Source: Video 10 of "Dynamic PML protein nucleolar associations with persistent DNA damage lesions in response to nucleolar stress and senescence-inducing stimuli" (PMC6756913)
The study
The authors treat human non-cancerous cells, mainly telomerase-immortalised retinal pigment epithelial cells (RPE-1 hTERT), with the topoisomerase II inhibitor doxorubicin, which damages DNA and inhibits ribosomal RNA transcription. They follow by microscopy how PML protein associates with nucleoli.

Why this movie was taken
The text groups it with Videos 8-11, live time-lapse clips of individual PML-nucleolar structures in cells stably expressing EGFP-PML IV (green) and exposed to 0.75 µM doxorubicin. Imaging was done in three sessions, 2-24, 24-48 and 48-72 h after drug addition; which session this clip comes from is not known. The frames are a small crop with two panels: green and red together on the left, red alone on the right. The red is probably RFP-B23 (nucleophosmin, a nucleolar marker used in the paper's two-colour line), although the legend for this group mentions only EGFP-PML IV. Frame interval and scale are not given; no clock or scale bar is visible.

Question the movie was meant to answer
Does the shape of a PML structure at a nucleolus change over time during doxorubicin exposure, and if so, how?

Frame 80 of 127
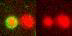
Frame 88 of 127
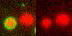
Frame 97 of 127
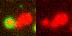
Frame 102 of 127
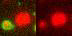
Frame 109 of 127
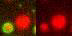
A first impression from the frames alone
The extension looks too large and too strong to be only the B23 lost from the shell. Seen: at 97-98 the extension is about as wide as the whole shell core and nearly as strong in B23 as the nucleolus. The core was always much weaker than the nucleolus, and by 97 it had lost only about a fifth of its signal (notes). Inference: simple outflow may not balance. Nucleolar material may have flowed toward the opening as a wetting bridge, or the released material may have recruited nucleoplasmic B23 once outside PML. A third B23 body at another depth is also possible. This would change the story from emptying to two-way contact. Display saturation of the nucleolus limits the comparison.

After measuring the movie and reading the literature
Leak from PML shell exceeds its measured loss
In one event, red nucleolar protein appeared first at the side of a PML shell and then joined the nucleolus, and for about four frames the picture held more red signal than the shell's loss seems able to supply, for a reason these display-clipped images cannot settle.

What cannot be settled comes first. The data are one event in one display-scaled movie, with no photolabelling or z-stack. My first explanation of the surplus, display clipping, failed a stricter test.

A PML shell holding nucleophosmin (B23) sits beside a nucleolus. At frames 95-98 a broad B23 extension joins them. The first reader thought it too large to be only what the shell lost. Part of the reasoning was wrong: the shell core had already reached the top of the display scale, and the 'one fifth lost' figure comes from a circle that overlaps the extension. A clipped fit gives 44% by frame 97.

Yet the surplus itself survives. Total red signal rises by about 3,350 units at 95-98 against position-matched frames, the highest four-frame mean with the nucleolus in view. Strong clipping can mimic this, but such models do not fit the brightness before release. Models that do fit predict no rise for conserved transfer, and a rise like the observed one if the extension were doubled. Against a true surplus, the fit finds an excess of only 2,117 units, within about two single-frame SDs; by 99-104 shell loss and gain elsewhere nearly balance; and one position-corrected regression removes the excess at 97-98, while others do not. Green signal rises too, so a depth or brightness change remains possible, though green sharpness does not change.

The direction is clearer. At 95 the bulge is at the shell while the facing nucleolar flank is unchanged. The flank rises from 96, the extension moves towards the nucleolus, and the fitted nucleolus does not shrink. In this one event, a bridge starting from the nucleolus is therefore unlikely. Exchange after contact, at probably five minutes per frame, is untested.

The clip is almost certainly Figure 5C, after drug washout, labelled 'Persistence (no change)'. The extension is visible in a published still but not discussed in the passages read. Complete fusion with the nucleolus is described as another fate, and ordinary human nucleoli merge through a short-lived neck. None of the five other movies opened shows a comparable B23 release.

What is left as new is small: one shell partly released its content, survived and refilled, with an apparent transient surplus of unknown origin. Seen: presence, order, apparent surplus. Untested: molecular source, opening mechanism, generality. Unclipped z-stacks with photolabelling would decide.

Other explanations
(1) Recruitment of nucleoplasmic B23 once outside PML, about 0.25. For: surplus like a doubled extension in matched models. Against: background shows no dip (49-52 against 48-53), and the total returns to baseline at 99-104, although clipping in the nucleolus could hide part of it.
(2) Nucleolar material flows to the opening: about 0.05 as the first step; after contact at 96 two-way exchange is untested. It would not raise the total unless clipped nucleolar signal spread into unclipped pixels, which is possible and was not modelled.
(3) Focus, depth, brightness or crop effect: about 0.4. For: single-frame totals reach 52k without an event (frames 77, 106); green shell signal also rises, 11,934 to 13,918, 14,250 and 13,870 at 96-98 (baseline SD 449). Against: green sharpness is at baseline at 95-98 (0.211-0.223 against 0.216), and brightness regressors do not remove the excess robustly.
(4) Third B23 body from another depth, about 0.05. Against: absent at 94, first seen joined to the shell, with matching shell loss.

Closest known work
Nearest opened: PMC6756913 (source), same cells, reports complete fusion of PML-NDS with the nucleolus. Left as new: in 1 of 1 event, partial release with the shell surviving and refilling, and an unexplained transient B23 surplus. PMC6879204 (opened at passages): NPM-labelled human nucleoli coalesce, neck visible only for minutes, rounding takes hours; no PML shell. PMC11466457 (opened at passages): PML-NDS contain nucleolar material and rDNA; no leak or live budget in passages read. PMC8613291 (abstract only): chromatin slows nucleolar coalescence.

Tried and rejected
Clipping as the full explanation: rejected after baseline-matched simulation. Fixed circle as release measure at 95-98: overlaps extension. Two-body fit at 95-99: higher residual (16.9 against 12.1 at 96). Three-body fits at 93, 94 and 124 are degenerate. Regressing out nucleolus position: altered by the event itself, gives contradictory answers. Control: an injected V=10,000 extension raised the total by 8.4-9.7k, so the budget can see added material. No exact duplicate frames. The matched models' released fraction (0.18 at 97, 0.34 at 98) disagrees with the fit (0.44 at 97), so absolute amounts are model-dependent.

